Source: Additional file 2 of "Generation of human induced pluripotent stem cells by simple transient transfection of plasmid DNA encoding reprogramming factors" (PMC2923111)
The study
The authors transfect human foreskin fibroblasts with non-episomal plasmids encoding OCT4, NANOG, SOX2 and LIN28, and characterise a resulting cell line, iPSK3. Among other tests, they put iPSK3 cells through directed differentiation protocols in culture.

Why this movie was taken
It is part of the test of the cardiac protocol. iPSK3 cells on Matrigel were treated for 5 days with Activin A and BMP4 in RPMI/B27 medium, then kept in RPMI/B27. A cluster of the differentiated cells was loaded with the calcium-sensitive dye fluo-4 AM (2 µM, 20 min at 37°C, then washed); green reports cytosolic calcium, brighter when calcium rises. Single panel, laser-scanning confocal microscope, 10× air objective (NA 0.45). The methods give one image every 700 ms; whether each frame of this file is one acquisition is not stated, and some frames may be repeats. No clock, scale bar or labels are visible in the supplied frames.

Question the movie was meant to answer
How does the intracellular calcium signal behave over time in cells of this cluster, and does it differ between cells or regions?

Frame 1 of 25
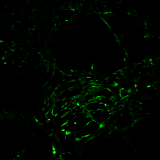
The cells here descend from reprogrammed fibroblasts that Activin A and BMP4 pushed toward mesoderm and, if the protocol worked, toward heart muscle. In a beating cardiomyocyte, each action potential opens L-type channels, and the calcium that enters triggers further release from the sarcoplasmic reticulum through ryanodine receptors. Calcium floods the cytosol, contraction follows, and SERCA and the sodium-calcium exchanger clear it again. Stem-cell-derived cardiomyocytes are immature but often fire spontaneously, and gap junctions can synchronise neighbours. Fluo-4 reports the cytosolic calcium, so the movie asks whether it cycles, and whether cells do so together.

At this moment most of the cluster holds low calcium or little dye. Slender, elongated cells or processes, dimly to moderately fluorescent, curve in roughly parallel bundles around dark spaces, and a thin strand borders the large dark area above them. That area may be cell-free, out of the focal plane or simply too dim to detect. A few compact spots are much brighter; they could be cells with high calcium, rounded or dying cells, or trapped dye. The dim majority is probably between transients, but a single frame cannot separate resting calcium from uneven loading, and the elongated shape alone does not identify cardiomyocytes.

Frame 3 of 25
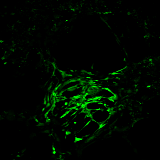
Many cells in the core of the cluster have fired a calcium transient together. Between one frame and the next, after a slight dimming, fluo-4 rises along the curved bundles and the strands around the dark spaces, and cells along the upper edge of the bundle join in. Cells in the surrounding periphery stay almost unchanged, so brighter illumination cannot explain it. A rise this abrupt across many cells fits an action potential spreading through gap junctions and triggering sarcoplasmic reticulum release, probably faster than the sampling can resolve, since no wavefront is visible. The strand at the lower rim of the large dark area and one compact mid-core cell rise in the same step.

Not every cell follows. The long thin strand bordering the large dark area fades, as do two hooked processes, one on each flank of the core, and a compact right-flank cell. All of these were already dimming a step before the core fired, so they are probably clearing calcium from earlier transients of their own. The core's earlier dimness now looks like low calcium rather than poor loading, while several peripheral bright spots that hold steady could be trapped dye or non-cycling cells.

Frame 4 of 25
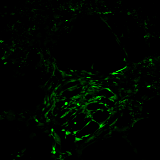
The core cells are now clearing the calcium they released. Fluo-4 falls together along the curved bundles and around the dark spaces, losing about three quarters of its rise within one frame step, while peripheral cells hold steady. SERCA refilling the sarcoplasmic reticulum and the sodium-calcium exchanger probably drive this decay, as in other cardiomyocytes. The shared fall, like the shared rise, supports electrical coupling, though this movie does not test it. One compact mid-core spot was bright from the start and may be a non-cycling cell or trapped dye. The compact cell beside it rose with the core but stays high, so it handles calcium more slowly.

Other cells now rise. At the lower margin, a branched process with its broad cell, a compact cell and a short strand brighten as the core fades, as do thin processes on the core's lower right flank. The strand at the lower rim of the large dark area, raised with the core, stays high. The lower-margin cells may fire out of phase with the core, as a separate or weakly coupled group. Most were equally dim before the beat, when the core was at rest, so relaxation returning them to focus does not explain their rise.

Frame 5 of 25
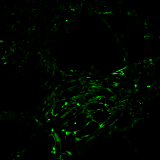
The core is in the tail of its calcium decay: fluo-4 dims only a little further along the curved bundles, after the large drop one step earlier. SERCA and the sodium-calcium exchanger have probably done most of their work, and cytosolic calcium is approaching its diastolic level.

Meanwhile, scattered single cells brighten on their own. The left-flank hook goes from nearly dark to bright, while the right-flank hook stays dim, so the two hooks are separate cells with separate timing. The broad elongated cell at the lower margin rises further, and two compact cells on the core's right flank and a compact cell next to the strand under the large dark area brighten sharply. Their close neighbours stay flat or dim. At the lower margin, the short strand that rose last step is already fading, so these signals are staggered rather than shared.

This favours independent calcium transients in weakly coupled or non-cardiac cells. Refocusing by relaxation looks unlikely, because surrounding structures barely move, but it is not excluded.

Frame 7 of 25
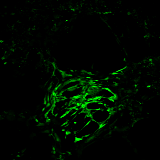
The core has fired a second shared calcium transient, so its cells cycle rather than having responded once. Calcium drifts slightly lower, then fluo-4 jumps within one frame step along the curved bundles, around the dark spaces and in branched cells at the upper edge. The outer periphery hardly changes. The previous upstroke came four frames earlier, about 2.8 s if each frame is one acquisition. A rapid rise with slower decay, now repeated, fits spontaneous pacemaking with calcium-induced release, as shown in other iPS-derived cardiomyocytes (PMC3069979), though the pacemaker is not identifiable.

Before this beat, a strand at the lower margin and an elongated cell beside the core brighten alone. As the core fires, the left-flank hook loses about a quarter of its signal, and the broad lower-margin cell and several right-flank cells dim. The broad cell and some right-flank cells were already falling a step earlier, and the core shows no sideways shift as it fires. These declines fit the end of separate transients better than contraction pulling cells out of focus, although movement in depth is not excluded. The right-flank hook stays dim throughout.

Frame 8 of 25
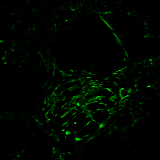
The core cells are clearing their second transient much as they cleared the first. Fluo-4 drops sharply within one frame step along the curved bundles and around the dark spaces, while a few compact spots stay bright and the outer periphery holds steady. This repeat of fast rise and early steep decay fits coordinated release and reuptake by the sarcoplasmic reticulum, though the movie cannot show which transporters do the work.

As the core falls, the long thin strand along the large dark area brightens over nearly its whole length, with no visible wavefront. Its faint outline was already in the same place, so calcium probably rose in the strand itself, though a small focal shift remains possible. The strand at the dark area's lower rim, raised since the first beat, dims in the same step.

The right-flank hook and a rounded neighbour also brighten together, perhaps because they are coupled to each other. They stayed dim after the first beat, so they do not answer every core transient. The left-flank hook keeps fading from its own earlier rise. Cells around the core therefore seem to run separate calcium cycles.

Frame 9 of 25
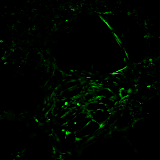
The core cells are entering the tail of their second calcium decay, repeating the sequence after the first beat: a steep fall, then a smaller dimming along the curved bundles. Their clearance is therefore reproducible from beat to beat, with only about 5% of the rise left two steps after each upstroke, as cytosolic calcium nears its diastolic level.

Against that decline, one compact cell within the core goes from dim to among the brightest in a single step. Its bright compact neighbour stays in place with little change, so a calcium rise of its own is more likely than a focal shift. The same cell rose with the first beat, six frames ago, but ignored the second. Lying inside the synchronised region evidently does not force every cell to follow it.

The long strand beside the large dark area climbs slightly further, while the strand at its lower rim regains the calcium it lost last step. The rim strand has been active since the first beat, well before the long strand, so a signal passing between them is only a guess. The long strand's sustained elevation suggests slower calcium handling than in the core. At the lower margin, a compact cell that fires with the core is still clearing.

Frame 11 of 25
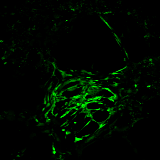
The core cells have fired a third shared calcium transient, so they are pacing regularly: upstrokes arrive at frames 3, 7 and 11, about 2.8 s apart if each frame is one acquisition. Calcium first sinks slightly further, then fluo-4 surges within one step along the curved bundles, around the dark spaces and into branched cells at the upper edge. The similar set of cells recruited each time fits a stable, electrically coupled network with spontaneous pacemaking.

One step before the upstroke, a short strand at the lower margin and two right-flank cells brighten. They could be early-firing cells, but nothing shows that they drive the core. The strand's compact neighbour rises with the core.

The left-flank hook, which dimmed at the second beat, now brightens sharply with the core. Contraction pulling it out of focus would not act in opposite directions on two similar beats, so it probably runs its own cycle, with rises six frames apart. The right-flank hook, its rounded neighbour and the compact mid-core cell fade, but all were already falling before the upstroke. The long strand only dims, indicating a slower decline.

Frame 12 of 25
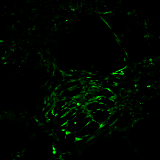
The core cells are clearing their third transient, again with a steep fall in fluo-4 within one frame step along the curved bundles and around the dark spaces. Three beats with the same rise and early decay point to a steady release-and-clearance cycle, probably dominated by sarcoplasmic reticulum reuptake, though transporter contributions are not measured here. Decay is not uniform: a compact cell at the lower margin that fires with the core keeps about half of its rise, where the bundles keep about a quarter, so it clears calcium more slowly. The branched junction below the rounded dark space looks brighter than the bundles at every stage but loses the same share of its rise, so it probably holds more dye. Several compact spots barely change.

Other cells rise as the core falls. A compact cell beside the strand at the large dark area's lower rim appears abruptly while that strand stays high; a slender cell on the core's lower right flank and a short cell near its lower left edge also brighten. Their neighbours hold position, favouring local calcium rises. The long strand dims further, still slower than the core.

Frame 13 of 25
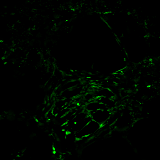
The core cells are in the tail of their third calcium decay. Fluo-4 slips only slightly along the curved bundles after the steep fall one step earlier. After each beat the core keeps roughly a quarter of its rise one step on and about 5% two steps on, as a single exponential clearance would give. The branched junction below the rounded dark space again looks brighter but falls in step, which fits heavier dye loading.

At the lower margin, a compact cell loses calcium while the short strand touching it brightens sharply. The compact cell has risen with every core beat and clears more slowly than the bundles, so it belongs with the core. The strand rose a step before the last beat and rises two steps after it now, so it appears to run a cycle of its own. A fixed relay between the two is unlikely. Both stay in place, which favours calcium over refocusing.

The strand at the large dark area's lower rim and its compact neighbour dim together, so they may be coupled or share a stimulus. The long strand keeps dimming, and the outer periphery remains steady.

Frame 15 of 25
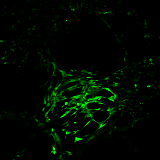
The core cells have fired their fourth shared transient, again four frames after the last. This strengthens the case for regular pacemaking, with fluo-4 surging within one step along the curved bundles, around the dark spaces and into branched cells at the upper edge, while the outer periphery stays flat.

This time the lower core leads. One step earlier, a patch beside the oval dark space and the branched junction below the rounded one brighten, the junction by about three quarters of its usual rise, while the upper bundles remain at diastolic level. Activation may have started low and spread upward, but a beat beginning partway through a line-by-line scan could look the same. A compact mid-core cell also rises early, probably on its own cycle.

The branched process, broad cell and short strand at the lower margin, silent since their rise after the first beat, brighten with the core. The two right-flank cells that rose at frames 5 and 10 do so too. On other beats these cells fired at other times, so their match with the core is probably coincidental. A short elongated cell in the lower core and the left-flank hook begin dimming before the upstroke, which favours their own calcium decline over contraction.

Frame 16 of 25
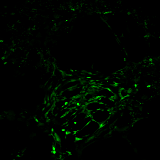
The core cells are clearing their fourth transient, with fluo-4 again falling steeply within one step along the curved bundles and around the dark spaces. Release and early clearance therefore keep nearly the same timing from beat to beat. The mid-core patch that led the upstroke dims with the bundles rather than visibly ahead of them, so its early rise has no matching early fall at this sampling. The branched junction below the rounded dark space dims with them too.

As the core falls, the right-flank hook and its rounded neighbour go from almost undetectable to clearly bright together, one step after the beat, as they did after the second. They stayed dim after the first beat and were already fading when the third arrived, so they do not alternate with the core beat for beat; they may be coupled to each other and cycle about half as often. Refocusing as the core relaxes should recur every beat, so it fits poorly. The lower-margin group, which rose with the core, fades more slowly than it. A short cell at the core's lower left edge brightens. The long strand stays dim, unlike after the second beat, so it probably follows a slower or irregular rhythm of its own.

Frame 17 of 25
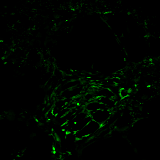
The core cells are entering the tail of their fourth calcium decay: fluo-4 falls only a little further along the curved bundles. The course of clearance has now been nearly the same after four beats.

Other cells load their cytosol with calcium late in this cycle. At the lower margin, the compact cell dims with the core while its touching strand brightens sharply, two steps after the beat as in the last cycle. Earlier the strand rose one step after the first beat and one step before the second and third, so it keeps no stable delay; its rises come every two to four frames on a rhythm of its own.

A short elongated cell in the lower core and the left-flank hook, with its short neighbour, also rise, while the right-flank hook brightens further. The left-flank hook rose at frames 5 and 11, so it is firing every six frames, between beats or with one as the timing falls. One of the two bright compact mid-core cells loses much of its signal as the other holds steady, so the first handles calcium dynamically; the second may be non-cycling or hold trapped dye.

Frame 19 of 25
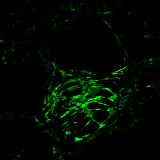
The core cells have fired their fifth shared transient, keeping the four-frame interval: after a slight further decline, fluo-4 surges within one step along the curved bundles, around the dark spaces and into branched cells at the upper edge. Rhythm and recruitment are stable, as expected of a coupled, spontaneously pacing network. The mid-core patch that led the fourth beat stays low until the others fire, weakening its case as a fixed initiation site.

One step before the upstroke, the strand at the large dark area's lower rim and its compact neighbour brighten abruptly while the core is at its minimum, and the long strand then starts to rise along its length as the core fires. In the earlier episode the rim strand also became active first, but five frames ahead rather than one. A relay toward the long strand is possible, yet without a fixed delay the two may simply cycle separately. The long strand's return after about 11 frames suggests a slower rhythm.

The right-flank hook fades as the core fires, with left-flank and lower-core cells, but both hooks had begun to dim a step earlier. With no sideways movement of the cells, the end of their own transients explains this better than loss of focus.

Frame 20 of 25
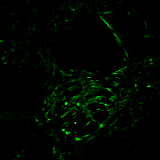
The core cells are clearing their fifth transient: fluo-4 falls steeply along the curved bundles and around the dark spaces, one step after the upstroke, while the outer periphery stays steady.

The long strand behaves differently. Its calcium keeps climbing over nearly its whole length as the core fades, so its rise spans at least two steps where the core's takes one. That fits slower calcium handling and argues against a focal change limited to the core's contraction. The strand at the dark area's lower rim dims meanwhile, as it did when the long strand rose after the second beat.

Several single cells fire now. Two right-flank cells brighten, having risen at frames 5, 10 and 15; a five-frame rhythm beside a four-frame core has carried them through every phase of its beat, so they are probably not driven by it. One compact mid-core cell reappears abruptly beside a bright neighbour that barely changes. Its earlier rises came with, between and just before beats, so it is not locked to them either. Another, between the two large dark spaces in the core, lights up after a long silence. The short cell at the lower left edge brightens too.

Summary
The core of this cluster behaves like a spontaneously active cardiac network. Its cells raise cytosolic calcium together, probably when an action potential crosses gap junctions and triggers sarcoplasmic reticulum release. Reuptake and extrusion then clear it, though the movie tests neither the channels nor the transporters. Shared upstrokes appear in frames 3, 7, 11, 15, 19 and 23. One step later about three quarters of the rise is gone, and two steps later about 95%, close to a single exponential. The interval is about 2.8 s, or 21 beats per minute, if each frame is one 700 ms acquisition; at that sampling, a much faster rhythm could be aliased. No fixed pacemaker is resolved: the lower core (a mid-core patch and the branched junction) led the fourth beat only.

Around and within the core, other cells run calcium cycles of their own. Right-flank cells rise at frames 5, 10, 15 and 20, the left-flank hook at 5, 11, 17 and 23, the right-flank hook at 8, 16 and 25, the lower-margin group at 4, 15 and 24, and the long strand at 8 and 19. The outer periphery stays nearly constant.

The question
The movie answers partly. Calcium cycles repeatedly in the core, with abrupt rises and slower decays every four frames (rises at 3, 7, 11, 15, 19, 23; early decay one frame later). Regions clearly differ: surrounding cells have intervals of roughly five to eleven frames and drift relative to the core, so their dimming as the core fires on some beats is mostly coincidence of timing. The left-flank hook fades at frame 7 but rises with the core at 11 and 23. Cells show no measurable sideways shift during beats, which makes contraction an unlikely cause, although movement in depth is not excluded. Peripheral cells scarcely change. What remains open is the absolute rate, the spread of activation and the identity of the separate cells. Cardiac identity and gap-junction coupling are inferred, not shown.

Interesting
The long strand cycles more slowly than the core, with episodes about 11 frames apart (roughly 8 s) and a rise spanning at least two steps. It could be a smooth-muscle-like, stromal or uncoupled immature cardiac cell. Its slower timing is fairly certain, but a regular period is not, with one repeat. Longer recording followed by troponin, smooth-muscle actin and connexin-43 staining of the same cells would test this.

Two right-flank cells, some distance apart, fired together at frames 5, 10, 15 and 20, then not at 25. They drift through every phase of the core beat, so they are probably uncoupled from the core, yet may be coupled to each other or share a stimulus. The timing is clear; the link between them is a guess. Dye transfer or a gap-junction blocker would test it. Some human mesenchymal stem cells also show spontaneous calcium oscillations (PMC4203723), so independent cycling alone does not make a cell cardiac.

One compact mid-core cell rises at frames 3, 9, 14 and 20, with, between or just before beats. A non-myocyte or poorly coupled cell may sit inside the network. I am fairly confident the signal is its own calcium, since its bright neighbour stays in place. Faster imaging during pacing would show whether any core beat ever captures it.

